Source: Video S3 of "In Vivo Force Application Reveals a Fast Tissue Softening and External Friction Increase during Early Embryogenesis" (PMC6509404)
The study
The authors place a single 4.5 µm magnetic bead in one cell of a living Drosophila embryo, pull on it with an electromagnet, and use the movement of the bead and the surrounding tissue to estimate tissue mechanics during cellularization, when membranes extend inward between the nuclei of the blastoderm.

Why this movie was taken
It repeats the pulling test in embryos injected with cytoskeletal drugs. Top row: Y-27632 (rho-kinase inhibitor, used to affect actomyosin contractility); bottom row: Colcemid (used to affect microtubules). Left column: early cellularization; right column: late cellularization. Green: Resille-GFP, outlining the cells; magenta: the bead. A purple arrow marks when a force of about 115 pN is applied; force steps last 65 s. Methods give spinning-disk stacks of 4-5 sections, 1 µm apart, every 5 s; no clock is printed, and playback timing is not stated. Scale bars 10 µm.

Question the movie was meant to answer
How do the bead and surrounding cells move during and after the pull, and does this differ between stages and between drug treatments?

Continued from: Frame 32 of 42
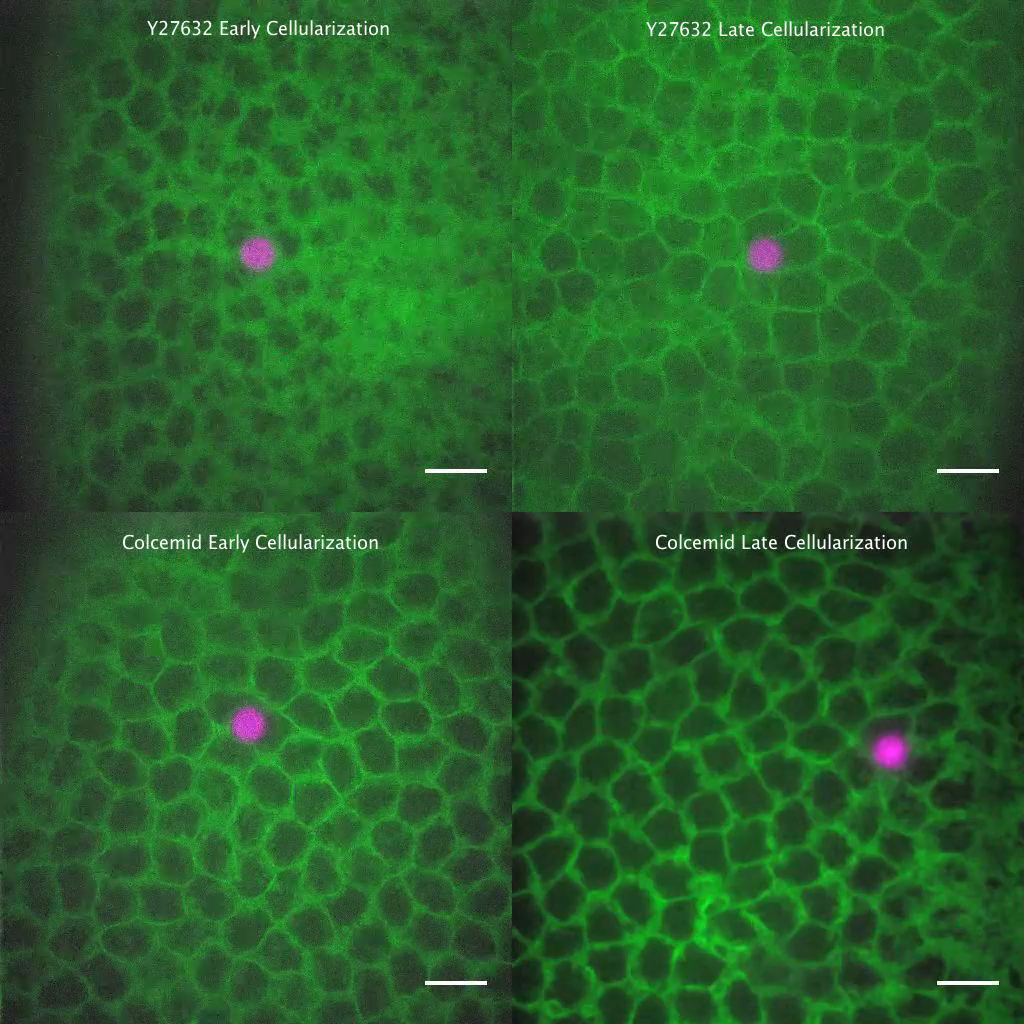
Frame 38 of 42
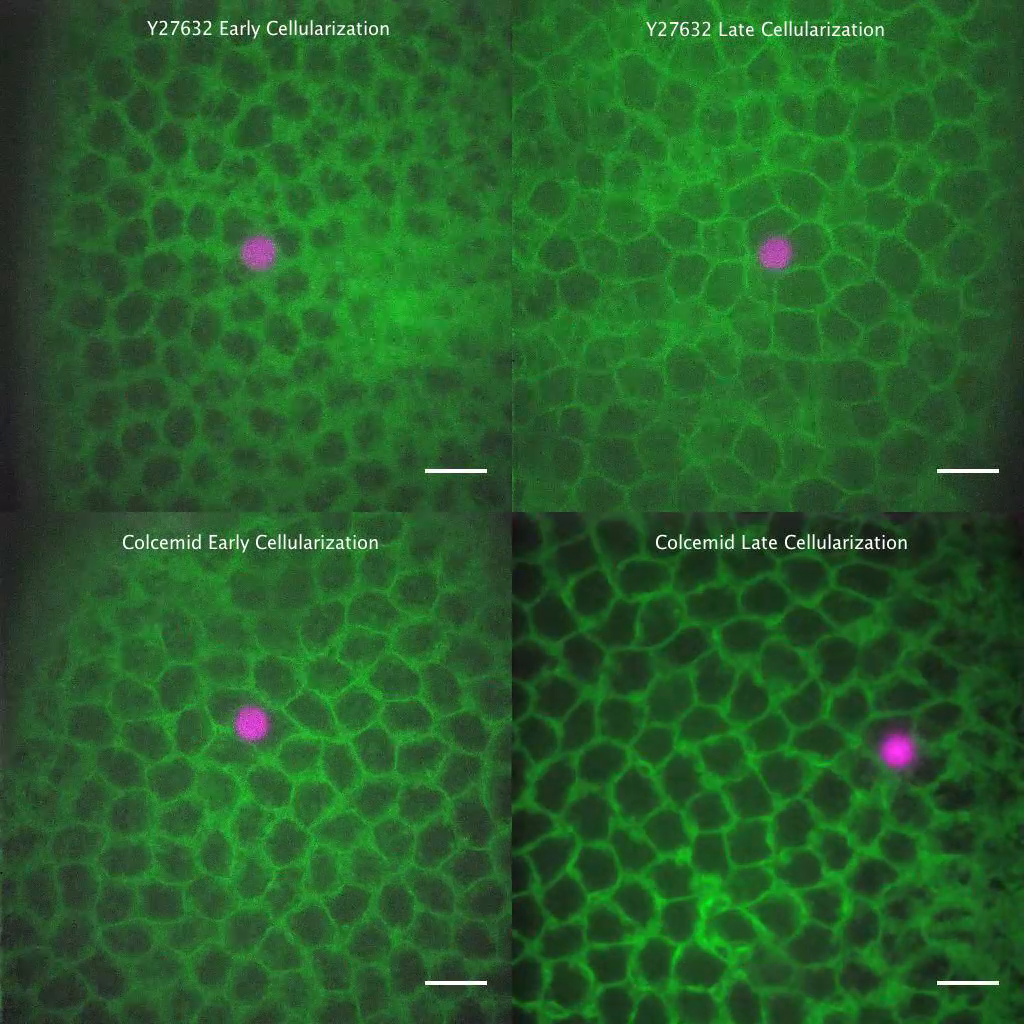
The cells are still releasing stored strain, but the recoil is fading. Since the previous note the beads have returned a further 1.7 µm in late Y-27632, 1.2 µm in late Colcemid, 0.5 µm in early Colcemid and 0.2 µm in early Y-27632, each below its pace in the preceding interval. In late Y-27632 the neighbouring cells return by another 0.2–0.4 µm, as a strained sheet would. In late Colcemid the cells around the bead drift a further 0.3–0.4 µm in the recoil direction, beyond where they began, so roughly a third of that bead's latest return is probably tissue movement.

Cumulative recovery is now roughly 70% in both Y-27632 embryos, a little over half in late Colcemid and about 40% in early Colcemid. Allowing for the tissue drift, late Colcemid would also be nearer 40–45%. How far the cells yielded depended on stage, whereas the fraction recovered separates more by drug. Lost microtubules might leave more of the load to irreversible cytoplasmic flow, but one embryo per condition makes this a guess, and early Y-27632's small displacement lies close to drift. The remaining 2–3 µm in the other three could be flow, remodelling or very slow recoil.

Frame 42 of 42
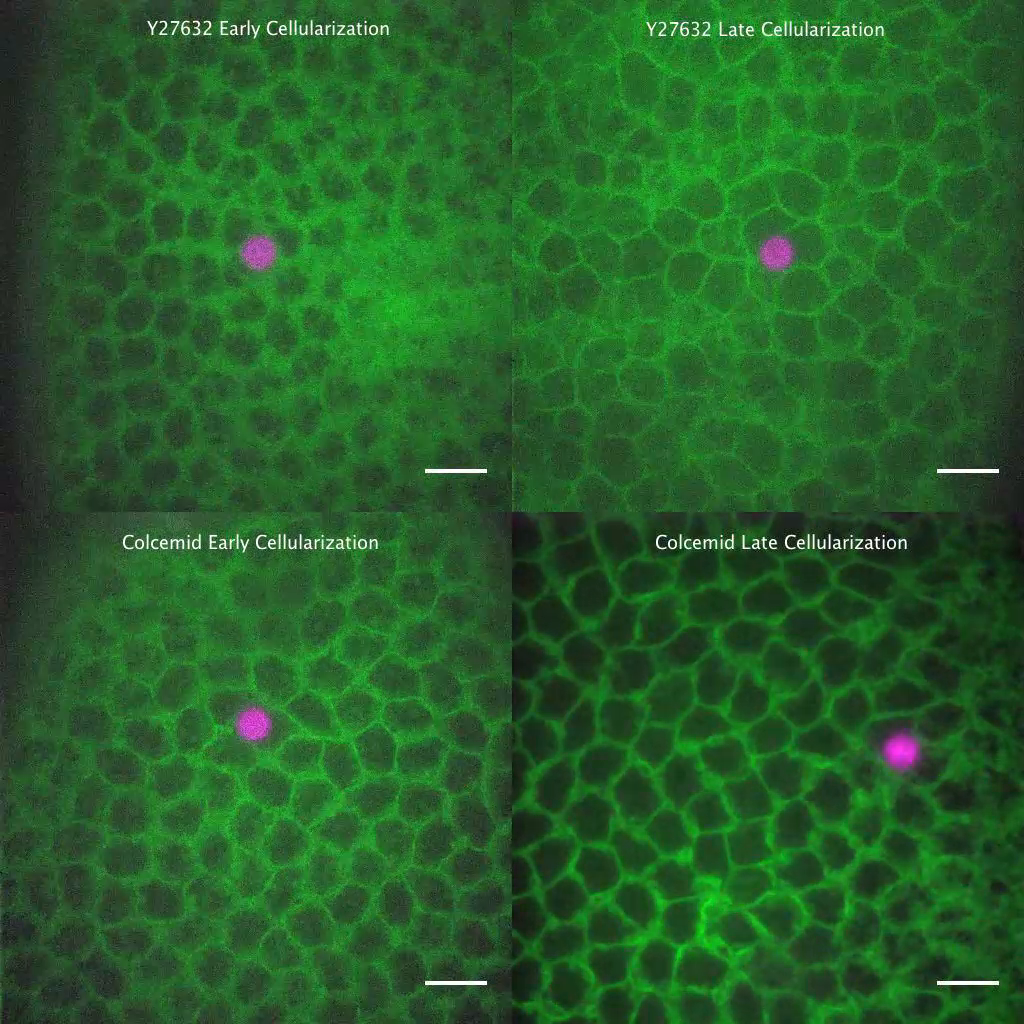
The two Y-27632 embryos have nearly finished recoiling, while the Colcemid beads are still moving back slowly. The early Y-27632 bead has stopped within measurement limits and the late one advances only about 0.2 µm. Late Colcemid returns another 0.6 µm and early Colcemid about 0.3 µm, close to their previous rates. In late Colcemid the surrounding cells drift 0.2 µm the same way, so only part of its last step is recoil.

Recovery is now 70–75% in both Y-27632 embryos and about half in early Colcemid. Late Colcemid reaches two thirds as measured, but nearer half once the 0.9 µm drift of the nearby tissue is allowed for. Part of the drug difference is slower recovery, because stored stress may be relaxing through a more viscous or obstructed path in the Colcemid cells, so the final unrecovered share cannot be compared yet. These last steps also approach baseline drift.

Unrecovered displacement in the Y-27632 cells more likely reflects flow or remodelling. In early Y-27632 the adjacent cells keep about 0.4 µm of the bead's remaining 0.6 µm, so most of it is shared by the tissue rather than left inside one cell. Across the movie all four recoiled substantially, and later embryos yielded more: about five-fold with Y-27632 but only 1.4-fold with Colcemid.

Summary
The blastoderm is dividing a shared cytoplasm into cells, and a pulled bead tests the cytoplasm, nuclei, membranes and cortex around it. Times assume 5 s per frame, which the 13-frame pull supports. For the first minute (frames 1–12) the cells hold their beads nearly still. Under force (frames 13–25, about 60–125 s) they yield quickly, then more slowly. Total travel is about 9 µm in late Y-27632, 6 µm in late Colcemid, 4 µm in early Colcemid and 2 µm in early Y-27632. In late Y-27632 the borders near the bead are drawn out and the whole field follows: nearly 2 µm in adjacent cells and 0.9 µm beyond 25 µm. In the other three, adjacent cells move 0.6–0.7 µm and distant ones 0.3 µm or less. After release (frames 26–42, about 125–205 s) beads return, fast then slow, and so do the displaced late Y-27632 cells. Recovery reaches 70–75% in both Y-27632 embryos and about half in early Colcemid. Late Colcemid appears to recover two thirds, but tissue drift accounts for some of that, so about half is likelier. This is viscoelastic behaviour: membrane and cortex probably store strain while cytoplasm resists by flowing. The Colcemid recoil is unfinished.

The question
Partly answered. Cells creep under load and recoil partially after it, and how far neighbours follow differs between embryos (frames 15–25 and 26–42; compare 12, 25 and 42). The study's untreated embryos, pulled the same way in a companion movie, give a reference: the bead travels about 2.4 µm early and 6.9 µm late, a 2.9-fold difference, and recovers about 70% at both stages. With Y-27632 the stage difference persists (about five-fold), so full rho-kinase activity is not needed for it. With Colcemid it shrinks to 1.4-fold, mainly because the early embryo yields more than the untreated one. Microtubules may therefore matter for the stage change. One reading from other work is indirect: the base of the cells is the stiff part, a bead in short cells touches it, and Colcemid stops cellularization and keeps cells short (PMC10584372). That could explain a lost late softening, but not by itself the softer early Colcemid embryo. Recoil survives in all four, so neither full rho-kinase activity nor intact microtubules seems essential for it, if both drugs worked. Each condition has one embryo, and bead depth is not shown.

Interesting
1. The late Colcemid bead moved about 1.5 µm sideways relative to nearby cells during the pull. It kept its sideways position while returning along the pull axis, but the tissue drifted the same way, so its offset from the cells fell to about 1 µm (frames 12, 25, 42). It may have slipped past a nucleus or membrane. I have moderate confidence in the offset, low in the cause. Test: label nuclei, track in three dimensions and repeat pulls.

2. The late Y-27632 sheet carried strain further than the untreated late embryo, where adjacent cells moved about 0.9 µm and those beyond 25 µm did not follow. Reduced contractility might lower resistance to sliding or alter coupling between cells. I am confident that the cells moved with the force, because they start and reverse with it, but have low confidence in the cause. Test: repeat in many embryos and map displacement against distance with bead depth matched.

3. Late Y-27632 cells vary more in size and outline than untreated late cells, even far from the bead. Weakened contractility might fail to even out neighbours, or nuclei might have been lost earlier. I am fairly sure of the variation, unsure of the cause. Test: compare cell areas and nuclear counts with water-injected embryos at matched depth.

